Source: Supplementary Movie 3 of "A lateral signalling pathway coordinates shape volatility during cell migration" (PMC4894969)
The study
The authors use cultured human MDA-MB-231 breast cancer cells, stimulated to migrate with active conditioned medium (ACM) collected from fibroblast L cells. They silence planar cell polarity components and related proteins with siRNA and examine cell edges, the actin network and migration.

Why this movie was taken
It is one of a set of live actin movies comparing control cells with cells in which a single pathway is silenced. Here the cells were transfected with siRNA against Smurf2, an E3 ubiquitin ligase already known to target the polarity protein Prickle1 for degradation. The cells stably express YFP-actin (shown in green), which reports the actin network. ACM was added three days after transfection, and filming began 4 h after that. Single panel, spinning-disc confocal, one frame every 6 s, 70 frames (about 7 min), played at 5 frames per second. No clock or scale bar is visible in the frames supplied.

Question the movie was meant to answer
How do the cell edge and the actin network behave over time in an ACM-treated cell when Smurf2 is silenced?

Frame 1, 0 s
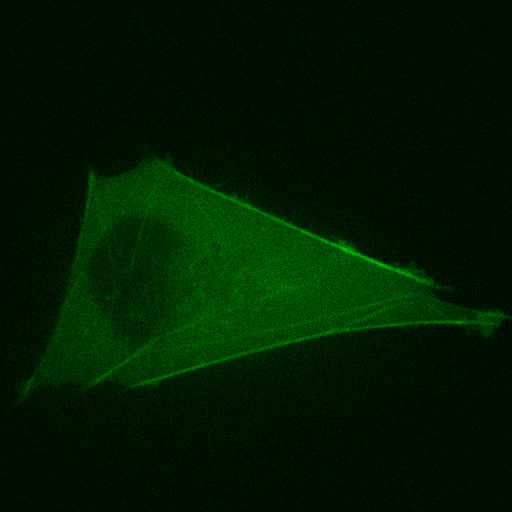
This MDA-MB-231 cell moves by balancing two actin systems. Branched, Arp2/3-driven networks push the membrane outward as protrusions, while myosin II-bearing bundles, anchored at adhesions, pull the edge taut. In migrating cells generally, the two are kept in different places, and planar cell polarity proteins are thought to help assign them. Smurf2 normally marks Prickle1 for degradation, so its loss should let Prickle1 persist or spread; the movie asks whether edge and network dynamics then change under ACM.

At this moment the cell appears to be dominated by tension rather than protrusion. YFP-actin concentrates in thick cables along the two long sides, which run nearly straight or bow gently inward between pointed corners, as expected of contractile bundles strung between adhesion sites. Thinner stress fibres cross the cell body, and a few pass over or under the nucleus, which stands out because it excludes most of the YFP-actin. The diffuse signal elsewhere is probably largely unbundled actin, including monomer. Protrusive actin is limited to small ruffles or spikes along the upper cable and at the tapered tip and corners, with no broad lamellipodium. One frame cannot show whether these protrusions are growing, or which end leads; nor can it attribute this shape to Smurf2 loss without the control cells.

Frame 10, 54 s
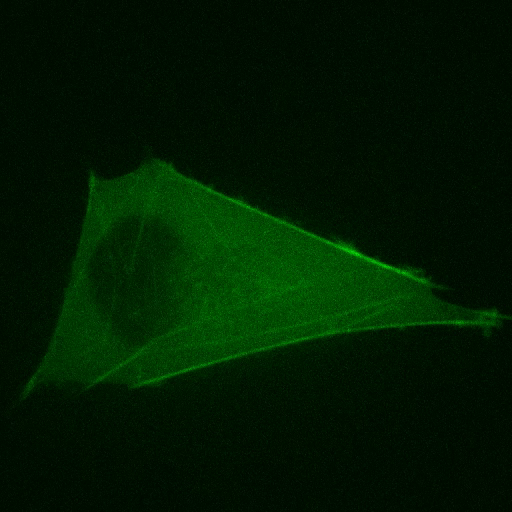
Over these 54 s the cell holds its shape by near-balanced tension, while its protrusive actin turns over without gaining ground. The two long edge cables barely move and their end points stay put, which suggests firm adhesions and pull matched by resistance; steady bundles can still be exchanging actin subunits, which this label cannot reveal. The small ruffles and spikes outside the upper cable change shape within seconds, yet keep reappearing at much the same places and never widen into a lamellipodium. Polymerisation therefore remains active there, probably as short-lived local bursts that collapse or fold back against the taut edge.

The clearest net changes are small: the edge between the two upper corners near the nucleus becomes a smoother, slightly deeper arc, as expected when membrane is drawn in between fixed anchors, and the little lobes at the tapered tip shrink. Neither end advances, so a leading end still cannot be assigned.

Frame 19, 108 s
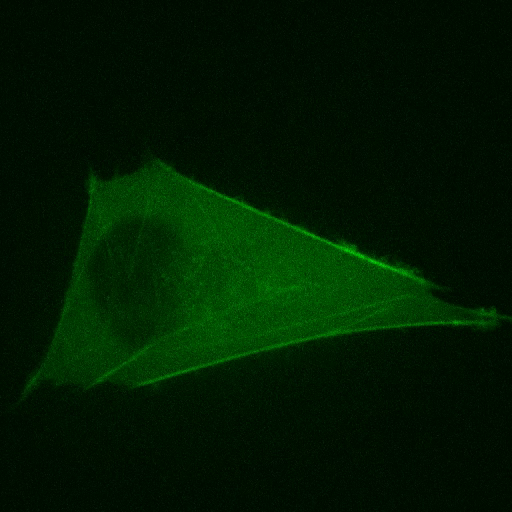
The cell remains in a tensile stalemate: its long edge cables and main anchor points barely shift, while the actin at its margin keeps remodelling. The blunt upper corner beside the nucleus loses its small shoulder and sharpens to a point, so the adjoining edge now runs in a shallow concave line. Local protrusive actin has probably collapsed there, letting cable tension draw the membrane in around a fixed adhesion. The neighbouring arc behaves unevenly: small spikes grow from the part farther from this corner, where the inward draw pauses, while the part nearest the corner continues to draw in about as slowly as before. Local polymerisation may therefore be resisting the pull only where it is active.

Ruffles along the upper cable persist at the same sites, changing shape without advancing. Polymerisation seems to be repeatedly restarted there but not converted into a lamellipodium.

Faint YFP-actin puncta show more clearly beside the nucleus from about 72 s. They could be actin patches on vesicles, but a slight focus change could also reveal them.

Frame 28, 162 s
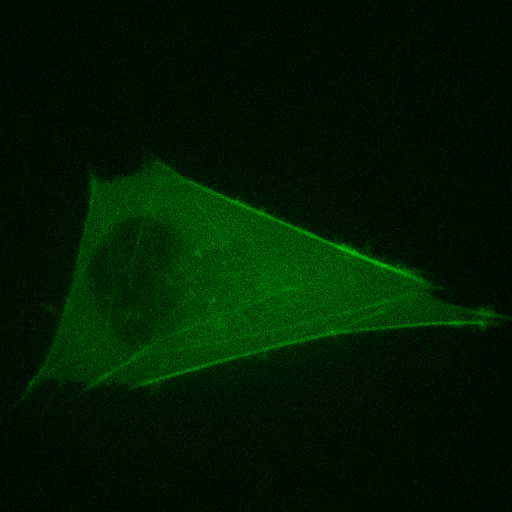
The cell's long cables still hold, but its actin assembly becomes more active both inside and at the margin. A compact YFP-actin cluster forms between the nucleus and the tapered end, beside the inner end of a central stress fibre. It is clear by 120 s, brightest at about 132 to 144 s, and dispersing by 156 s. A lifetime of about 40 s suggests a burst of assembly followed by disassembly, perhaps on a membrane compartment or as a small dorsal ruffle; actin alone cannot tell these apart.

The puncta beside the nucleus become more distinct and change position or intensity between frames. Because the cables and the fibres crossing the nucleus stay similarly sharp, a focus change now explains them less well, and actin on vesicles remains plausible.

At the margin, ruffling on the tapered third of the upper cable rises to taller, more crowded projections at about 110 to 150 s, including a new tuft between the two established ruffling sites. A tuft appears outside the nuclear end of the lower cable from about 120 s, and by 162 s others stand along its middle and beyond the nuclear-side edge. Polymerisation is thus not confined to one side, yet none of it carries the edge outward. Meanwhile the tapered tip begins to draw in slightly behind a thin trailing fibre, a first sign that pull there exceeds resistance.

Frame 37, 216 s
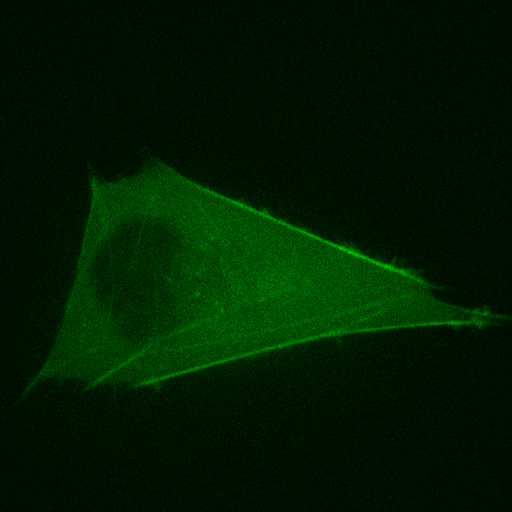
The cell keeps its edge cables while slowly contracting: the nuclear-side edge shifts inward, the tapered tip continues to draw in behind its trailing fibres, and the cell's spread area falls by between 1 and 2 per cent. Tension therefore slightly exceeds what adhesion and protrusion resist, although the attached fibre ends stay nearly in place.

Short-lived actin assemblies keep appearing and dissolving. A small cluster over the lower part of the nucleus, faint from about 156 s, becomes roughly ring-like by 180 s, is half faded by 192 s and leaves only a trace at about 204 s. Because the nucleus excludes most YFP-actin, this structure probably lies in the thin cortex above or below it. Its rounded form would fit a small dorsal ruffle, macropinocytic cup or actin around a vesicle, though no membrane marker distinguishes these. Together with the earlier cluster, it suggests that assembly bursts lasting under a minute recur at separate sites.

Marginal protrusions behave similarly. The tuft beyond the nuclear-side edge falls back to the edge by 198 s and is then lost, and the one below the middle of the lower cable disappears while another forms farther toward the tapered end. On the upper cable, ruffling shifts toward the tapered-end anchor and becomes prominent there. Local actin assembly thus relocates, but still builds no lamellipodium or lasting front.

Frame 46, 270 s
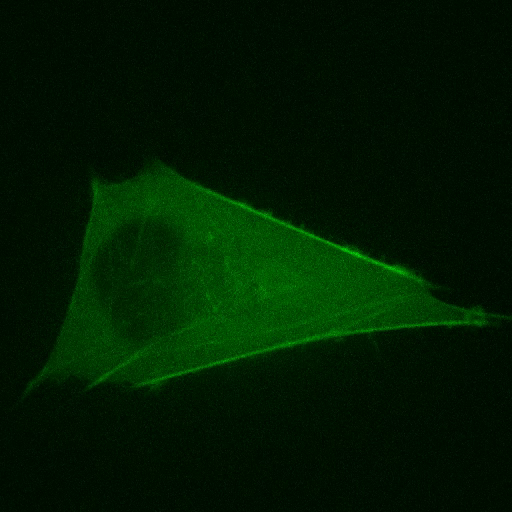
The cell keeps its cables but goes on drawing in, while its fast actin activity shifts inward and the ruffling at the margin subsides. The tapered tip withdraws further along its trailing fibres, and the nuclear-side edge creeps toward the nucleus. The spiky ruffles on the upper cable near its tapered-end anchor last until about 252 s, then shrink to a nearly smooth edge by 264 to 270 s. The cable itself stays bright, so the ruffles can be lost without it being dismantled. Small bumps remain farther along it, and a thin spike appears outside the lower cable.

Short actin streaks appear over the nucleus from about 234 s, while the longer fibre crossing the nucleus persists. One can be followed inward from near the nuclear-side border, covering about a third of the nuclear width by 270 s. This steady travel fits an actin-coated or actin-driven vesicle, or a small moving dorsal fold, better than unrelated bursts; actin alone cannot say which. Beside the nucleus, YFP-actin changes from mostly rounded puncta to include short, irregular streaks by 270 s, which could be similar structures. The inner part of the central stress fibre also fades, perhaps through partial disassembly or a slight focus change.

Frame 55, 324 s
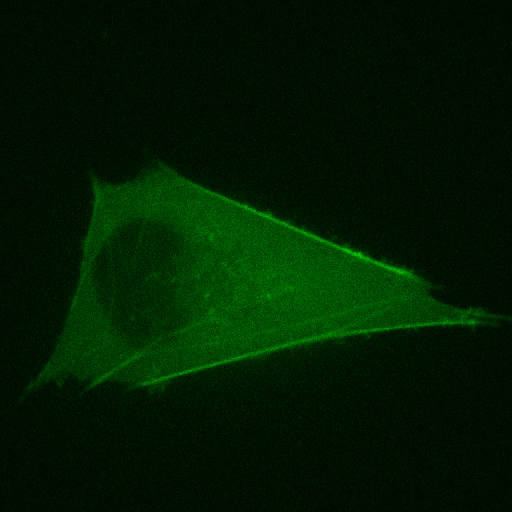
The cell contracts slowly around its long cables rather than standing still. The nuclear-side edge draws in by another few hundredths of a nuclear diameter, the nucleus shifts slightly toward the tapered end, and the tapered tip pulls back, leaving longer fibres ahead of it. These fibres hold their places, which suggests that they remain attached while the cytoplasm withdraws from them. The upper nuclear-side corner narrows around its pointed tip, probably because tension draws membrane inward beside a held adhesion.

Small protrusions still come and go at the margin: the thin spike outside the lower cable shortens to a nub, while by 324 s a low tuft sits on the nuclear-side edge and small teeth mark the edge near its lower corner. Upper-cable ruffles stay small, so local polymerisation again produces no lamellipodium.

Over the nucleus, the travelling streak slows and remains visible beside a second one as a pair of specks until about 312 s, fading by 324 s, so this assembly lasts for over a minute. Puncta beside the nucleus are distinct at 288 s, weak at 300 s and back by 312 to 324 s in a changed pattern. The lower stress fibre stays equally sharp when they weaken, so a whole-cell focus change is unlikely, although structures high in the cell could still leave the focal plane.

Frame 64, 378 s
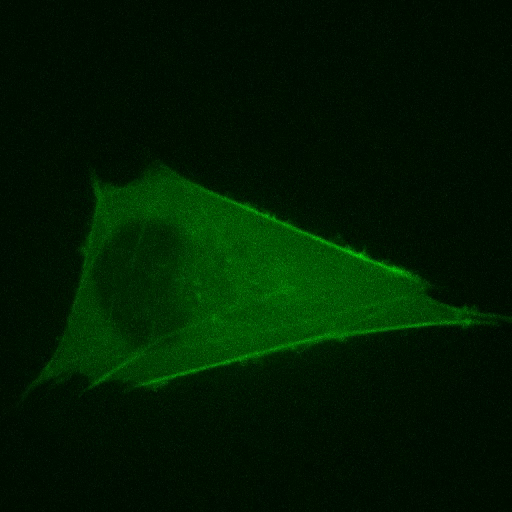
The cell keeps both long cables, but its tapered end continues to retract. The tip and the end of the upper cable both draw in, leaving thin fibres ahead of them, while the middle of the lower cable bows out slightly toward a straighter line. In strongly adherent cells, the curve of such an edge bundle reflects the balance between tension along it and tension in the cell surface (PMC8391736), so this small straightening may mean that the balance is shifting; a change at its ends could also do it.

Protrusive actin again changes places along the margin. On the upper cable, spikes become more distinct by 378 s, but farther from the tapered-end anchor than the ruffles lost earlier; the stretch nearest the anchor remains comparatively quiet. The tuft on the nuclear-side edge persists as a small projection and low tufts now lie along the middle of the lower cable, while the teeth near the lower nuclear-side corner become less distinct. Local polymerisation is probably being restarted at scattered edge sites, but none recruits its neighbours into a lamellipodium.

Over the nucleus, the last specks are gone by about 342 s, while the long fibre there remains. Beside the nucleus, most puncta keep rearranging, but a small cluster near the inner end of the lower stress fibre is visible in most frames from 330 to 378 s. That relative persistence could reflect actin held on a membrane compartment or at the fibre's end; YFP-actin alone cannot distinguish these.

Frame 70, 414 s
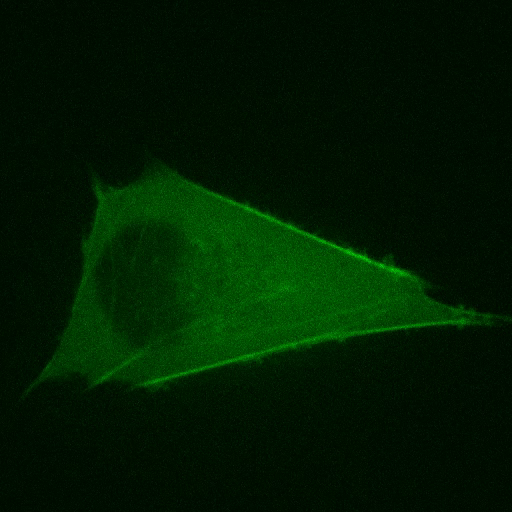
The cell ends the movie still contracting slowly around its two long cables: the tapered tip and the upper cable's end draw in again, and thin fibres mark where both corners beside the upper part of the nucleus used to reach. Small actin assemblies are still replaced around this frame. On the upper cable, the spikes prominent at 378 s subside and a new tuft stands nearer the tapered end by 414 s. The lower-cable tufts shrink without fully disappearing, and the projection beside the nucleus persists without spreading.

The actin cluster at the inner end of the lower stress fibre loses its distinct form by 414 s, so it was only relatively long-lived. Nearby puncta keep rearranging, and faint extra fibres show over the nucleus at 414 s, through either assembly or a small focus change.

Over about 7 min, this Smurf2-silenced cell under ACM therefore shows scattered, brief polymerisation that never becomes a lamellipodium or clear front, while spread area falls by about 4 per cent. Misplaced Prickle1 might weaken the coordination of protrusion with contraction, but testing that requires Prickle1 localisation, many control and silenced cells, and longer tracking.

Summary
In this MDA-MB-231 cell, straight or inward-bowed actin cables probably pull between adhesions under myosin II tension, while local polymerisation makes small ruffles and spikes. From 0 to 414 s the two long cables persist, but the cell slowly contracts around them. Mainly after about 100 s, the tapered tip withdraws by roughly a quarter of a nuclear diameter, leaving thin fibres ahead of it, and the upper cable's end draws in too. The nuclear-side edge moves inward by about a tenth of a nuclear diameter and the nucleus shifts by nearly as much toward the tapered end. The upper corners beside the nucleus narrow to thin processes. The middle of the lower cable bows outward slightly, but this does not balance the losses: spread area falls by about 4 per cent. Upper-cable ruffling peaks at about 110 to 150 s, stays lively near the tapered-end anchor until 252 s, then returns only as smaller, scattered spikes, while low tufts appear on the lower cable. Inside, a YFP-actin cluster lasts from about 114 to 156 s, a ring-like one from about 156 to 204 s, and a streak travels across part of the nucleus from about 234 to 312 s.

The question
The movie answers this partly. It shows a tensile, nearly straight edge with brief protrusions that never become a lamellipodium, and a persistent cable network beneath changing actin puncta. In the companion control movie, also one cell under ACM, broad ruffling lobes stand at the corners with smoother concave sides between them. Over each 54 s the control edge typically sweeps out about twice as much new area per length of edge, roughly balanced by retraction, whereas this cell loses more than it gains. No front is established here, so protrusion and retraction are not visibly coupled into migration. The contrast fits a role for Smurf2 in supporting organised protrusion but cannot prove it: there is one cell per condition, no measure of knockdown or Prickle1, and only 7 min. An ordinary pause or retraction phase could look the same.

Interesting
1. Several corners withdraw and leave thin, probably still attached, fibres, while the lower edge straightens. Contractility may be slightly outpacing adhesion without a front to balance it. I am confident of the withdrawal, because the fibres ahead of it stay in place, and unsure of its cause; phototoxic contraction is possible. Paxillin imaging, a low-light control and blebbistatin would test this.

2. Spikes and ruffles recur outside a persistent cable on the upper edge, whereas the control cell's ruffles gather mainly on its lobes. Polymerisation and contraction may thus be sharing an edge rather than being segregated, as would follow if polarity cues were misplaced. The overlap is clear; the link to Prickle1 is a guess, since Smurf2 has other substrates, including Dishevelled (PMC7290506). Imaging Arp2/3, myosin II and Prickle1 together, in control, Smurf2-silenced and Smurf2/Prickle1 double-silenced cells, would test it.

3. Actin assemblies near or over the nucleus last from about 40 s to over a minute, and one of them travels. They could be dorsal ruffles, macropinocytic cups or actin on moving vesicles. I am fairly confident that they are real assemblies, because nearby stress fibres stay sharp while they change. Fast z-stacks with a membrane marker and dextran uptake would separate these.

